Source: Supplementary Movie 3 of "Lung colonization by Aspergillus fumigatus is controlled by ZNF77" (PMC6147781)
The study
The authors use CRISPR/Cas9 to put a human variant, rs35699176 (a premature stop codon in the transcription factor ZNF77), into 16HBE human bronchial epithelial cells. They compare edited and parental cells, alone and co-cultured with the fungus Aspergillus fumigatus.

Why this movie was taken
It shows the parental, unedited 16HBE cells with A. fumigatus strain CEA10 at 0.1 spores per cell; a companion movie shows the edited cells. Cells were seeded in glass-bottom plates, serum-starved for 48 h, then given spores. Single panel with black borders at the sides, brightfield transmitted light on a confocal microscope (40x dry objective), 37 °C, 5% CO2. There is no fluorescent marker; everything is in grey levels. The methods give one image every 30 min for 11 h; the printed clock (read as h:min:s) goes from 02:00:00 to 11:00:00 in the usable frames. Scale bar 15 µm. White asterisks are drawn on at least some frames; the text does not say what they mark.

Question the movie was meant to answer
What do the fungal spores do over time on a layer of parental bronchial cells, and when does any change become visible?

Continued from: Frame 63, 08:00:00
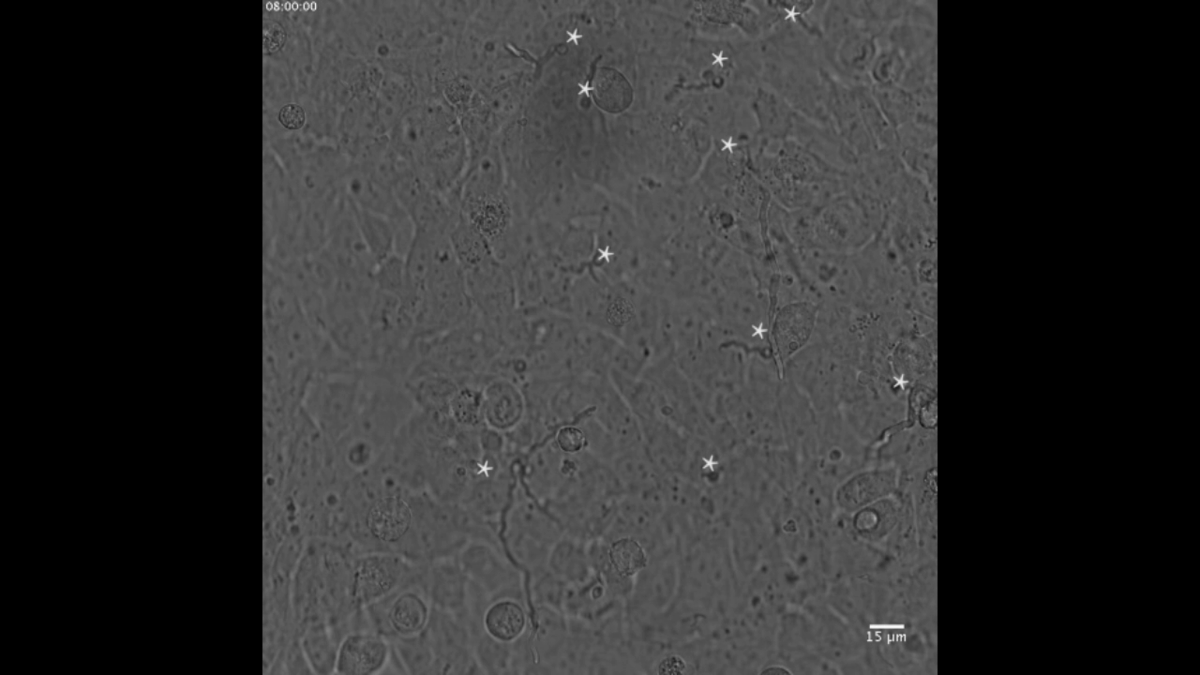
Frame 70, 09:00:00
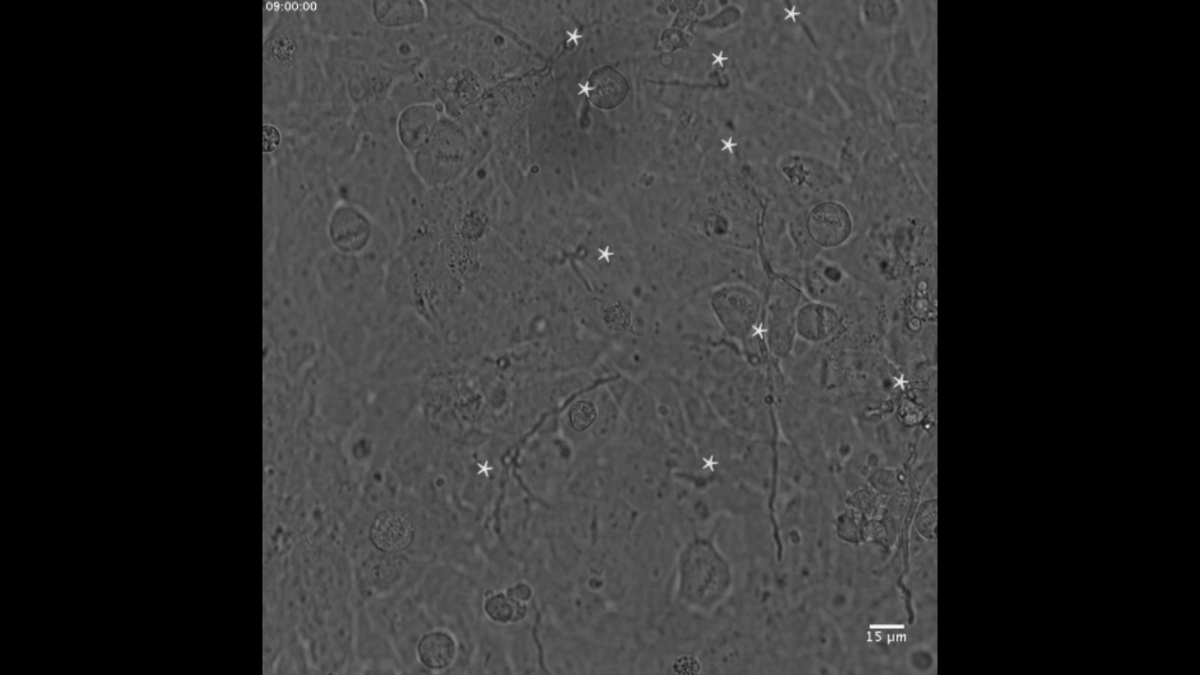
The fungus keeps extending rapidly, and cells beside hyphae are showing two fates: mitosis and death. The long hypha passing right of centre gained roughly 45–50 µm, then about 30 µm, averaging near 1.3 µm/min, close to its earlier pace, and now has what looks like a lateral branch about 30 µm long, meaning growth machinery is probably focusing at a second site behind the tip. The right-edge hypha advanced similarly. The upper-left germling's newer arm reached about 40 µm by 8:30 and now runs out of view, and its older arm is sharp again, supporting a branch.

Where the right-edge hypha passed two cells, one looked shrunken at 8:30 and a blebbed, granular cluster replaced them by 9 h. A round cell against the lower hypha also broke into lobes. Both lay against hyphae first, but neither link is firm: one lower-right cell already held a large inclusion, and the lower cell had been round since about 7 h, before the tip reached it.

Yet several rounded cells carry plates, one touching the apparent branch, possibly the former teardrop cell. The flagged cell near the top remains undivided since 6:30, suggesting mitotic delay. No clear hole has opened in the sheet.

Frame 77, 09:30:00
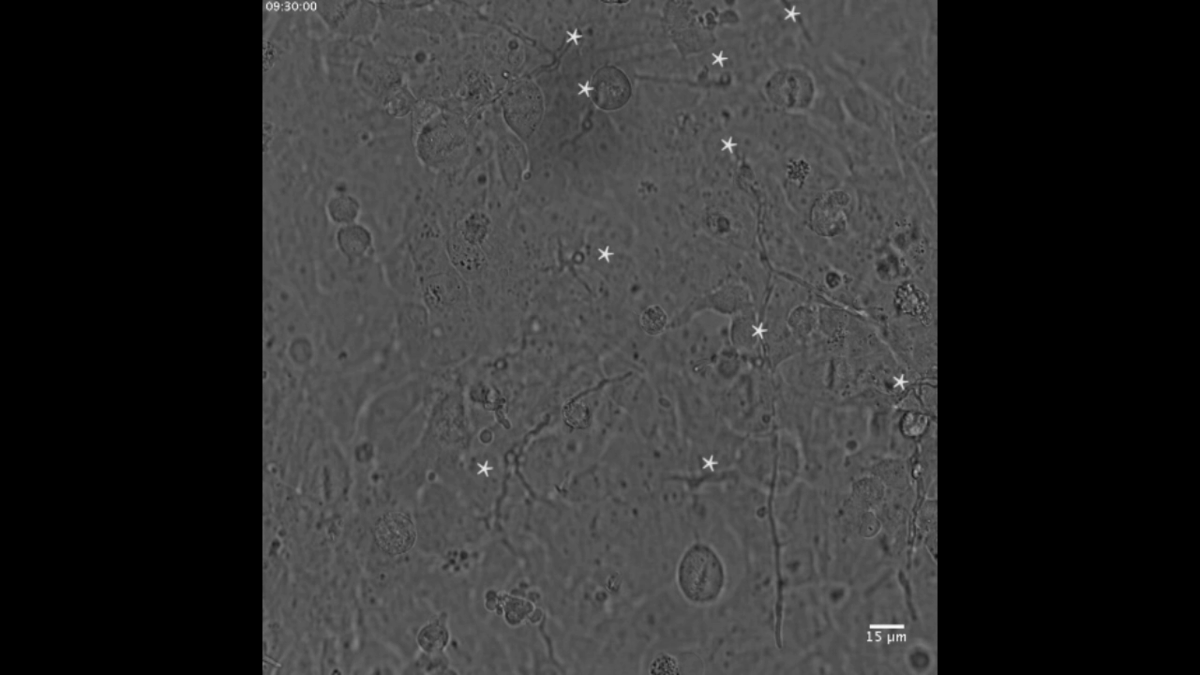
The fungus is moving from single hyphae towards a branched network, while epithelial cells still divide beneath it. The long hypha passing right of centre gained about 35 µm (roughly 1.2 µm/min), and its side arm lengthened by about 25 µm or more towards the right edge, confirming a lateral branch: two tips now extend from one hypha. Growth is uneven, as the right-edge tip and the lower germlings' upper arm barely advanced; either may have left focus. Their longest hypha already runs out of view.

The metaphase cell touching the branch has become two flattening daughters, so contact did not block anaphase. A plate-bearing cell at far left also split into two round daughters, and a polygonal cell at bottom rounded up. The flagged cell remains undivided.

Beside the lower-left hypha, the lobed cell fragmented further, favouring death. By the right-edge hypha, the blebbed cluster has given way to faint, flat outlines. It may have detached or partly respread, so my attribution of its collapse to contact is less secure.

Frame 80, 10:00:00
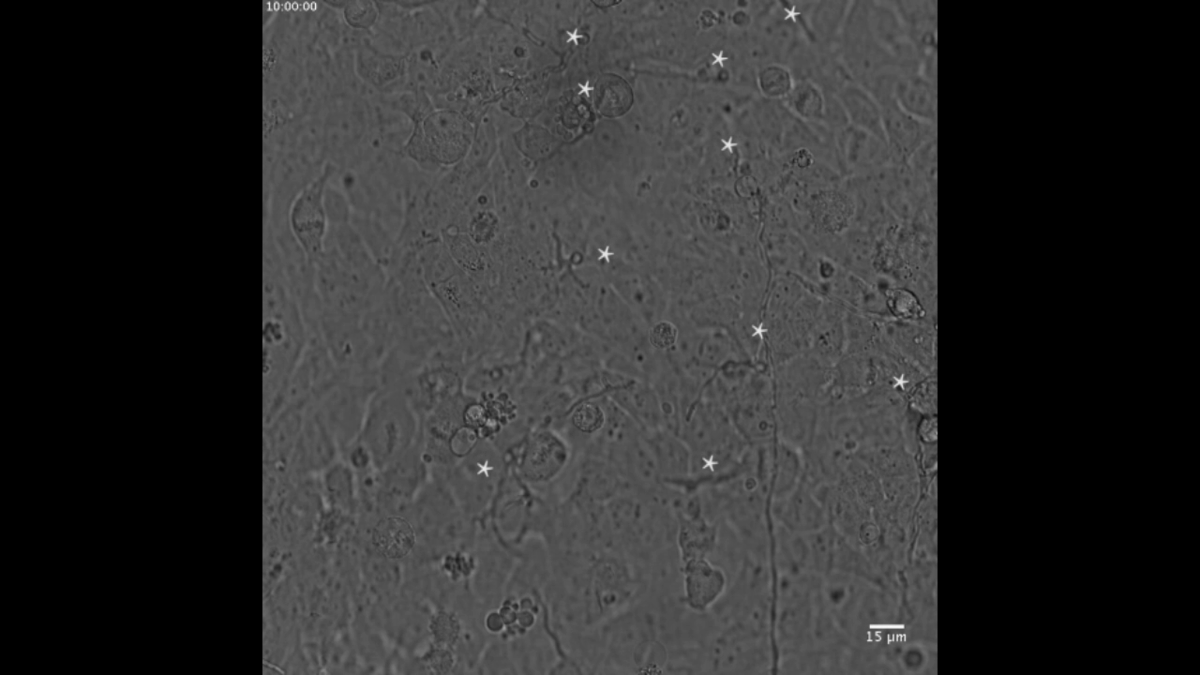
The fungus keeps extending by a few active tips, while the epithelium below still completes mitoses. The long hypha has run out of view, so its gain (at least 12 µm) is only a minimum. Beside it, a flagged germling now shows a curved process roughly 40 µm long, though part may have been out of focus before, and the flagged top germling's tube has reached about 25 µm. The lower germlings' upper arm again barely moved, so growth is uneven between tips.

The plate-bearing cell at upper right split into two daughters, and the oval cell at bottom has given way to two irregular bodies, probably daughters respreading. A bar right against the long hypha looks like a new metaphase plate. The flagged cell near the top remains undivided, and a lobed, blebbing body now lies between it and the germling's tube.

Death continues locally: the lobed cell by the lower-left hypha is now a cluster of separate spheres, resembling apoptotic bodies, and another blebbed cluster has appeared by the lower germlings. The refractile cell at the side branch probably held bright blebs at 9 h, when the branch tip was still about 35 µm away, so contact need not have started its decline.

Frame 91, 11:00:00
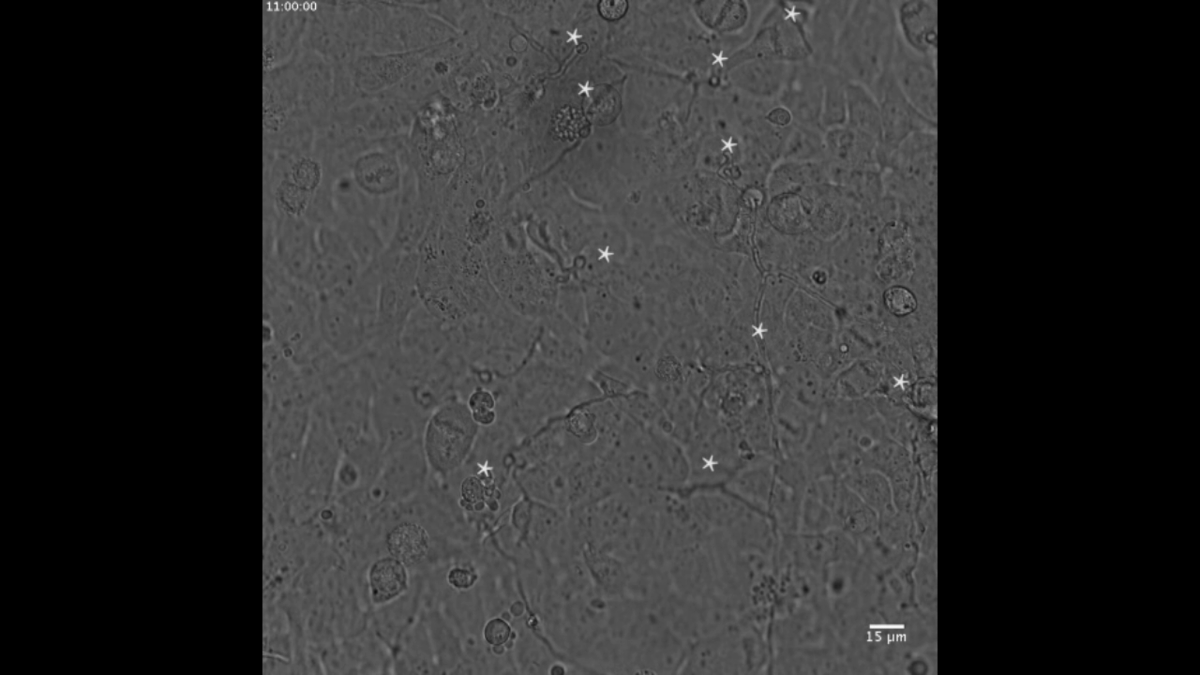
By 11 h the fungus is an asynchronous, branching network, while the epithelium still divides and shows scattered death. Short germlings are now catching up: the one by the flagged top cell doubled its hypha to about 50 µm, the central one lengthened its curved arm, and a late germling above the lower pair bears a tube of about 30 µm. The lower flagged germling sent a new arm roughly 25 µm to the long hypha. The lower-left hypha again traces back to the lower pair, as it did at 8:30, so it is one of their arms.

The far-left metaphase cell split, and new plates appear, one close to the lower pair. The long-delayed top cell became smaller and pointed without a visible division, suggesting failed mitosis or injury; its neighbour blebbed heavily beside a hypha. A new blebbed cluster lies across the long hypha and another beside the lower pair. The cell at the side branch became smooth, round and refractile, which could mean recovery or a condensed corpse.

Damage thus remains patchy, follows germination in places, and leaves no clear hole.

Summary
A human bronchial epithelial sheet keeps renewing itself while *Aspergillus fumigatus* conidia wake, polarise and grow by tip extension across it. From 2 to 4:30 h the presumed conidia stayed round, while epithelial cells rounded, aligned chromosomes, divided and respread; a few blebbed or fragmented before any germ tube was visible. Possible polarised bulges appeared at 5 h and a convincing germling at 5:30. By 6:30 germlings were spread across the field, and one round conidium right of centre had become pear-shaped and put out a tube in place. Several hyphae reached 35–90 µm by 7:30–8 h. The fastest, from the upper-right germling, advanced about 1–1.6 µm/min between 7:30 and 9:30, presumably fed by vesicles carrying wall-building enzymes to its tip. A first fork appeared on the upper-left hypha at 8 h, and the fastest hypha branched by 9 h. By 11 h late germlings had lengthened into an asynchronous, branching network. Cells beside hyphae divided, stalled or died, yet the sheet still covered the field with no clear hole.

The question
The movie answers the fungal part clearly: on parental cells, conidia germinate and become branching hyphae. The change is suggestive at 5:00, convincing at 5:30 and widespread by 6:30; branching begins at 8:00–9:00, and 11:00 shows the network. The effect on the epithelium is answered only partly. Some cells collapsed after contact (7:30, 9:00), but death began before germination, one of those cells had rounded before the hypha arrived, others changed shape ambiguously or were lost from view, and this movie has no spore-free control. Brightfield cannot show adhesion, uptake or invasion. In the companion movie of edited cells, conidia elongate at about 4:00–4:30 and bear clear tubes by 5:00, and the authors' legends put noticeable germination at 4.5 h against 5.5 h here. That fits earlier germination on edited cells, but one field per line with unsynchronised spores cannot establish an effect of ZNF77.

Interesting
First, germination and growth were strongly asynchronous: round bodies of the left cluster were still tubeless at 7 h while other conidia had tubes. Asynchrony is also seen in culture media without host cells (PMC7825634), so spore differences may suffice, but uptake by 16HBE cells delays germination too (PMC7468521). I am confident of the asynchrony, not its cause; tracking labelled spores with an inside/outside stain, with and without epithelium, would test it.

Second, the cell touching a flagged conidium near the top held a metaphase plate from 6:30 to 7:30, was undivided at 10 h, and was smaller and pointed at 11 h. Fungal contact might delay mitosis, but another cell divided while touching a hyphal branch, and the central cell stalled before germination. My confidence in a fungal cause is low; labelled chromosomes and tubulin, comparing contacted, uncontacted and spore-free cells, would test it.

Third, death was patchy and the sheet stayed closed, perhaps because neighbours spread and divisions replaced losses. In other work hyphae can also leave and pass between or through lung epithelial cells without lysing them (PMC7468521). Confidence is moderate; caspase and membrane-permeability dyes, a junction marker and resistance measurements would separate death, extrusion and barrier failure.

